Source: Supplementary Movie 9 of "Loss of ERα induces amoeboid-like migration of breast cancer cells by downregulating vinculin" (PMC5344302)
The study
The authors alter oestrogen receptor alpha or vinculin, a focal adhesion protein, in human breast cancer cells and test the effects on cell shape, protrusions, movement and metastasis, in culture and in mice.

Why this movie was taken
It is one of five example movies for the vinculin experiment, in which control and CRISPR/Cas9 vinculin-deleted MCF-7 cells embedded in Matrigel were compared; each movie illustrates one class of cell protrusion behaviour. The caption does not say whether this cell is control or vinculin-deleted. Imaging is label-free phase holography (HoloMonitor M4, 40x objective); there is no fluorescent marker, and grey level broadly reflects optical thickness. Single panel. The methods give one image every 2 min, played at 15 frames per second, with tracking over 4 h; no clock is printed and the time span of this 60-frame clip is not stated. A serum-containing Matrigel insert was placed to the right of the observation point as a chemoattractant. Scale bar 44.3 µm in total.

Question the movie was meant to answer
What shape and protrusions does the cell have, how large and how long-lived are they, and does the cell change position?

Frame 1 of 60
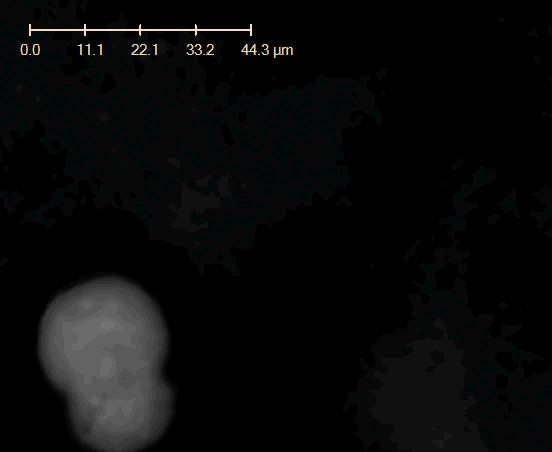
The system is a human breast cancer cell, MCF-7, embedded in Matrigel, a laminin-rich matrix it can grip through integrins. Inside the membrane, an actomyosin cortex holds the cell round against its internal pressure. In other work, cells protrude either by actin polymerising into sheets and spikes, or by pressure blowing out blebs where the cortex weakens or detaches. Vinculin links integrin-bound talin to actin, so it strengthens adhesions and lets cortical tension pull on the matrix. Deleting it could therefore change which protrusions form, how long they last, and whether they move the cell toward the serum source; whether this cell has vinculin is not stated.

At the start the cell material is compact and rounded, with optical thickness rising smoothly from the rim to the middle, as expected when tension dominates over spreading. It has two lobes, one about 26 µm across and a smaller one about 21 µm across whose far tip is cut off by the edge of the field, joined at a shallow waist. A waisted balloon is the form of a stable bleb: in zebrafish progenitor cells such a bleb fails to retract because its cortex flows back toward the cell body, where cortical tension constricts like a belt (PMC4328143). Another MCF-7 cell in this study, labelled stable-bleb by the authors, has the same outline of a large lobe joined to a smaller one. A single frame cannot show persistence, so two adherent cells or recent daughters remain possible. Neither lobe shows a small bleb, thin sheet or spike, and nothing yet marks a front facing the serum, though very thin protrusions could go undetected by phase thickness.

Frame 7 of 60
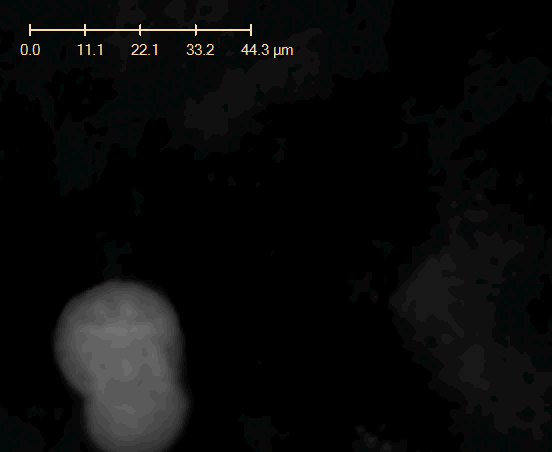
The two lobes stay rounded and become more smoothly joined, with no bleb, sheet or spike emerging, so cortical tension still seems to dominate. The notch on the serum-facing flank shallows from about frame 4 until that side is nearly straight, while the opposite indentation remains. If these are two cells, they are probably widening their contact, since MCF-7 cells are known to adhere through E-cadherin. If this is one cell, its cortex may be relaxing at the waist as cytoplasm fills it. The lost notch could also reflect a slight roll, so the two-cell question stays open.

Both lobes also shift together about 3 µm toward the serum, after a small backward step, over roughly 12 min if each frame is one 2-min image. A joint shift without a leading protrusion or a trailing tail could be cell movement, sliding of the gel or stage drift; with no fixed landmark, it is not yet evidence of chemotaxis.

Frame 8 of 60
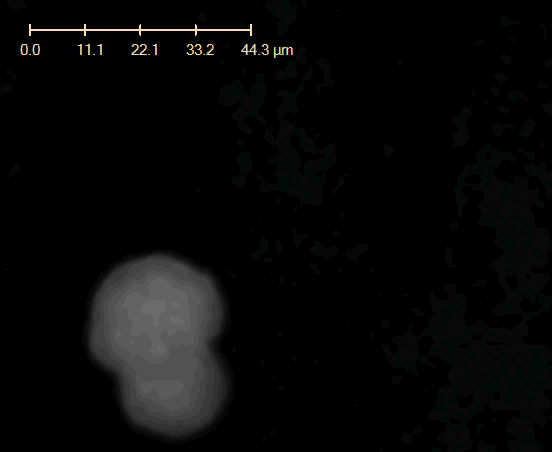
The pair is carried about 9 µm in a single frame, partly toward the serum and partly sideways, without extending a leading sheet or leaving a trailing tail. If this is one 2-min step, that is over 4 µm/min, far faster than MCF-7 cells usually crawl. Both lobes move together, so stage or gel displacement, or a gap in the recording, is more likely than chemotaxis.

The lobes also change relative to each other. The larger lobe's serum-facing flank rounds outward and the notch below it reappears, while the opposite indentation persists. Two tensed, adherent cells turning slightly would show this, as would one cell tightening its cortex at the waist. A broad, low bulge on the larger lobe is possible, but no distinct bleb has formed. The earlier notch loss therefore should not be read as lasting contact widening or waist relaxation; a roll now fits better, though the two-cell question stays open.

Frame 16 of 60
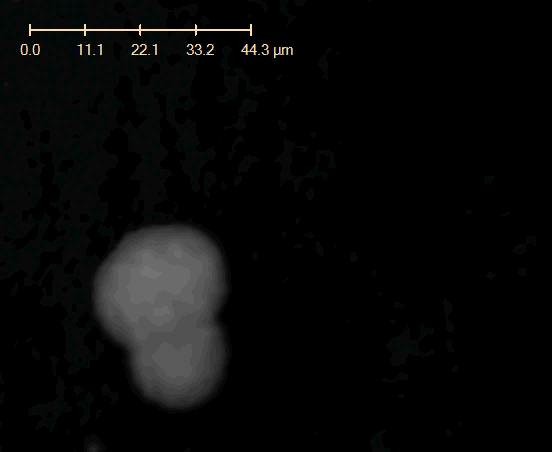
The cell material keeps its tense, two-lobed form, and no bleb, thin sheet or spike emerges over these eight frames. The broad swelling suspected on the larger lobe merges into its rounded outline, which argues against a bleb.

Both lobes are carried about 6 µm, mostly at right angles to the serum direction, with most of this before frame 12. A small object enters the field near the smaller lobe and later shifts slightly the same way. It is only a weak landmark, but it favours gel or stage drift over crawling, and nothing suggests chemotaxis.

Within the pair, the smaller lobe gradually narrows from about 22 to 20 µm while the larger barely changes width, and the serum-facing notch becomes shallower again by frame 15. Cortical contraction in the smaller lobe could cause this, but a slow roll of the pair would also explain it. Without clear growth of the larger lobe, cytoplasm flowing across the waist is not supported. One or two cells remains undecided.

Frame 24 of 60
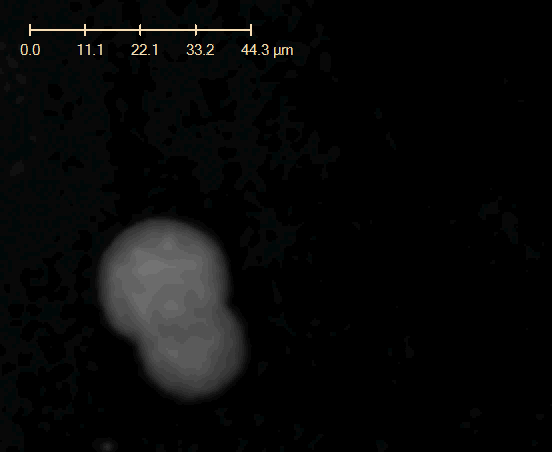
The pair turns in place: the smaller lobe swings about 10° around the larger one toward the serum, while both stay rounded and put out no bleb, sheet or spike. The serum-facing notch nearly vanishes around frame 19 and then reopens as the opposite indentation becomes shallower. Two small optically thick spots inside the larger lobe turn the same way, mostly between frames 17 and 20, so the pair probably rotates as a body at first; afterwards the smaller lobe swings a little further.

Cortical tension shifting at the contact between two cells, or bending at the waist of one cell, could drive this, as could uneven gel movement. The smaller lobe regains about 1–2 µm of width, so its earlier narrowing looks like changing orientation rather than lasting contraction. The smaller lobe moves about 3 µm toward the serum, the larger under 1 µm, and the nearby object also about 3 µm, so this is not evidence of chemotaxis.

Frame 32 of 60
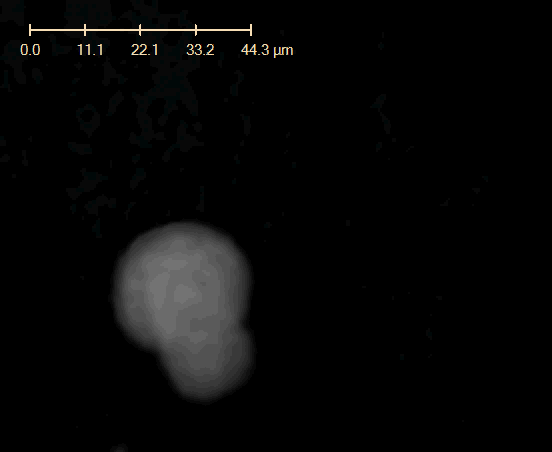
The pair first swings back by about 8° between frames 24 and 26, undoing most of the earlier turn, and then the smaller lobe shrinks in projection as the larger one broadens, the first clear opposite change in the pair. The smaller falls from about 21 to 18 µm across, its narrowest yet, while the larger grows by 1–2 µm to about 27 µm. From about frame 28 the smaller also becomes optically thinner, by roughly a tenth by frame 32, and the serum-facing notch sharpens. The summed optical thickness of the pair changes by only a few percent, so the material is shifting between the lobes or overlapping rather than being lost.

If this is one cell, its cortex may be contracting around the smaller lobe and pushing cytoplasm through the waist, a partial retraction of a stable bleb. That flow was unsupported earlier and is now plausible. Two cells rolling so that one partly overlaps the other fit as well: an optically thick band inside the larger lobe runs on from the smaller lobe's flank. A bulge lasting about an hour, at 2 min per frame, would far outlive ordinary blebs.

The lobes move about 3–4 µm toward the serum, but the nearby object moves about 2.5 µm the same way, so most of this is probably drift. No new bleb, sheet or spike appears.

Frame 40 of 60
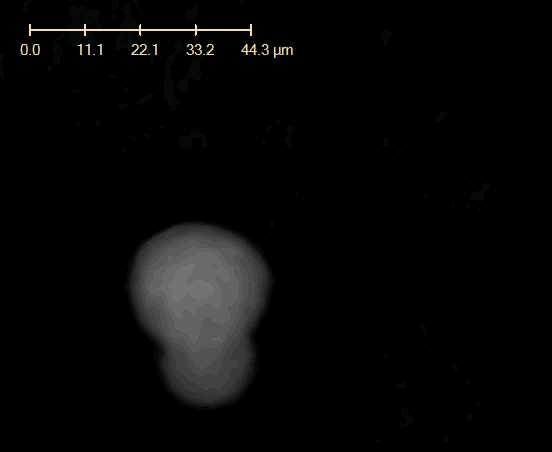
The pair straightens its axis, and the steady retraction suspected at frame 32 does not continue. The smaller lobe narrows slightly to about 17 µm by frames 36–37, then recovers to about 19 µm, while the larger lobe's footprint falls by several percent and the summed optical thickness of the pair stays level. That give-and-take fits cytoplasm flowing back into a bleb as the squeeze at its neck eases; it also fits two bodies that overlap less as they roll. The smaller lobe nevertheless stays optically thinner than before frame 28, although its width has recovered. A simple change of overlap would not be expected to leave its exposed part thin, so some flattening or loss of contents into the larger lobe is possible.

From frame 37 the larger lobe shifts about 3 µm toward the serum while the smaller moves only about 1 µm, reversing the earlier swing by roughly 13°. Drift alone would move both lobes equally, so the pair is turning or bending at its waist, perhaps through uneven cortical or contact tension. Without the nearby object, now out of view, gel movement remains possible.

The larger lobe also loses its roundness, broadening at the shoulders and tapering into the waist by frame 40, but it puts out no distinct bleb, sheet or spike toward the serum.

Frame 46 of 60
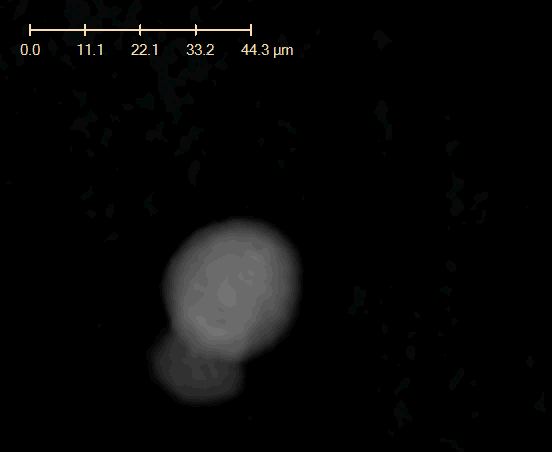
The pair now pivots sharply at its waist. Between about frames 43 and 46 the larger lobe moves about 5 µm toward the serum while the smaller moves roughly 1–2 µm the other way, tilting the axis by nearly 30° overall. Opposite movement excludes drift alone, but a pivot without a sheet, spike or distinct new bleb is not clear forward migration. Uneven cortical or contact tension could drive it, as could gel pulling on one side.

The smaller lobe, already thinner since about frame 28, thins again by about a fifth between frames 40 and 46, in a second step that starts around frame 42. It narrows to about 16–17 µm, then regains about 19 µm while staying thin. The larger lobe rounds up again, and its edge stands out across the smaller one, with a thick crescent where they meet. Two overlapping bodies would add their thickness there. A thick cell body bordering a thinner stable bleb could also give a sharp step at the neck, as in the authors' stable-bleb example, so the step alone does not identify two cells; the crescent gives that reading only modest support. Overlap alone does not explain the persistent thinning: the smaller body may have flattened, or, if it is a bleb, passed cytoplasm back to the larger lobe. The pair's summed optical thickness stays level, as such a transfer would predict, though overlap also conserves it.

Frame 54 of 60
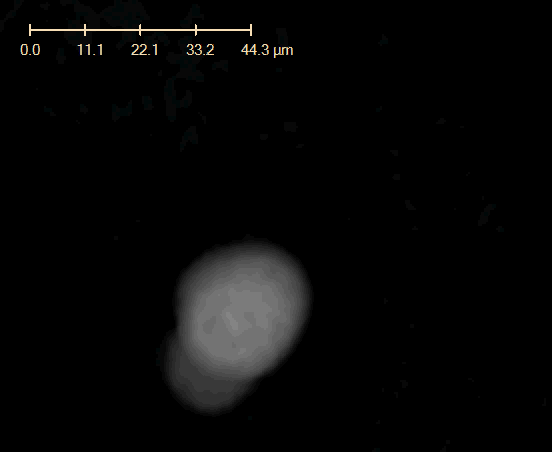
The pair shortens along its axis as the two lobes draw closer. Most of this happens between frames 51 and 53, when the larger lobe moves about 4 µm toward the smaller, which yields only 1–2 µm in the same direction. Shared drift could contribute, but cannot alone explain the closing gap. Contraction at a cell-cell contact, or at the waist of one cell, could drive it, as could rolling that lays one body over the other.

The larger lobe grows optically thicker toward its middle while its footprint shrinks slightly, and the thick crescent at the contact blends into it. Deeper overlap or rounding in height would do this; cytoplasmic inflow is also possible. The smaller lobe stays thin, narrows to about 15–16 µm by frames 49–50, then regains about 19 µm, so steady retraction remains unsupported.

The larger lobe changes from broad-shouldered to a tilted oval, without a distinct bleb, sheet or spike. Its net shift of 2–3 µm toward the serum is shared by the smaller lobe, so it is not evidence of chemotaxis.

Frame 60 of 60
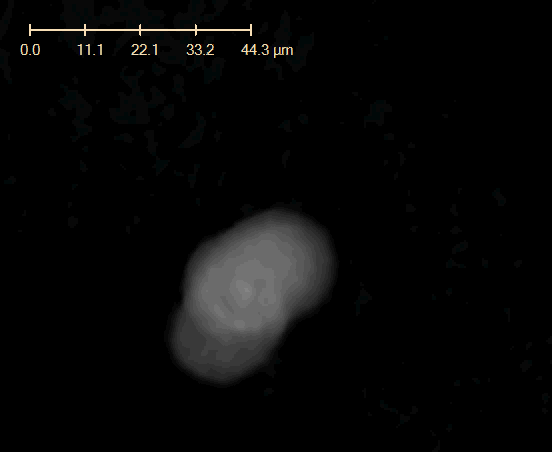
The pair lengthens again by about 3 µm, returning to the length it had at frame 46, so the shortening around frame 53 was temporary. From frame 57 more of the smaller lobe is exposed, and in frames 58–60 the larger lobe pushes its serum-facing end out into a broad, blunt bulge with a shallow constriction behind it on both flanks. That edge advances 3–4 µm toward the serum while the opposite edge stays put, but the whole body lengthens by only about 1.5 µm in these frames, so part of the advance is a shift of the body. The larger lobe's thick centre dims while its internal thick spot moves mostly with the smaller lobe, so the material is redistributing, not only drifting.

Pressure-driven cytoplasmic flow past a relaxing cortex could make such a bulge in one cell; two overlapping cells sliding apart would also leave a thick lens between thinner ends. The frames do not settle it.

Both lobes also travel about 6 µm sideways to the serum direction, probably largely by drift. Overall, this tense body keeps one large, rounded lobe on another for the whole clip, as a stable bleb would, but it repeatedly pivots and reshapes slowly rather than holding a fixed shape, without visible sheets, spikes or clear chemotaxis. The new bulge's lifetime remains unknown, and this behaviour alone cannot reveal vinculin status.

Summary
An MCF-7 cell in Matrigel balances a contractile actomyosin cortex against internal pressure, and adhesions can transmit that tension to the matrix. Here tension appears to dominate throughout: a rounded two-lobed body persists for all 60 frames, about 2 h if each frame is 2 min. It is probably one cell with a very large, long-lived (stable) bleb; two adherent cells remain possible.

The body keeps its form through frame 24 (about 46 min), despite a 9 µm jump at frame 8 that is probably displacement of stage or gel. By frame 32 (62 min) the smaller lobe narrows and begins to thin while the larger broadens. It then regains width by frame 40 but stays thin. Between frames 43 and 46 (84–90 min) the lobes move in opposite directions as the body pivots, and the smaller lobe thins further. The pair shortens around frame 53 (104 min), then lengthens as the larger lobe extends a blunt bulge at frames 58–60 (114–118 min). Cortical flow, contact tension or cells sliding over each other could drive this.

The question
Partly. The cell material is rounded and two-lobed, without visible sheets, spikes or small blebs; bumps of 1–2 µm, visible in the authors' bleb example, are absent here. The best class is stable bleb: the authors' other stable-bleb movie shows the same two-lobed outline, and the companion vinculin movies are labelled with the other four classes. On that reading the smaller lobe is a 15–22 µm protrusion lasting the whole clip (frames 1–60). If it is two cells, the only candidate protrusion is the blunt bulge at frames 58–60, whose edge advances 3–4 µm and is seen for about 4 min before recording ends.

Position does change: from frame 1 to 60 the larger lobe moves roughly 32 µm toward the serum and 13–15 µm sideways, the smaller about 20 and 13–16 µm. Much of this is not migration. About 8 µm of it comes from the jump at frame 8, and between frames 9 and 32 a nearby small object moves about 6 µm toward the serum alongside both lobes. After that no landmark remains, so later migration cannot be separated from drift. Vinculin status cannot be inferred.

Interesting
The larger lobe gains about 11 µm on the smaller toward the serum, turning the axis roughly 45° between frames 32 and 46. Uniform drift cannot do this. In zebrafish progenitors the rounded bleb end leads stable-bleb migration (PMC4328143); here, if the smaller, thinner lobe is the bleb, it ends up facing away from the serum, so it is not leading the cell there. I am confident of the turn, but unsure whether it reflects polarity, contact tension or gel strain. Embedded beads, and a control without serum, would test this.

The smaller lobe thins in steps, from about frame 28 and again from frame 42, to about two thirds of its starting optical thickness by frame 46, and recovers little when its width returns. The pair's summed optical thickness mostly stays within about 5%, so material seems to be redistributed rather than lost: cytoplasm may have passed to the larger lobe, or the smaller body may have slid under it and flattened. The thinning is clear, its cause uncertain. 3D imaging would separate these; myosin inhibition would test contractile flow.

A thick crescent appears where the lobes meet (frame 46), and a thick region lies between thinner ends at frame 60. Two overlapping cells would give this, but so could a thick cell body beside a thin bleb, so it does not overturn the stable-bleb reading. Nuclear, membrane and E-cadherin labels would decide it, and photobleaching cytoplasmic GFP would show whether the lobes share cytoplasm.

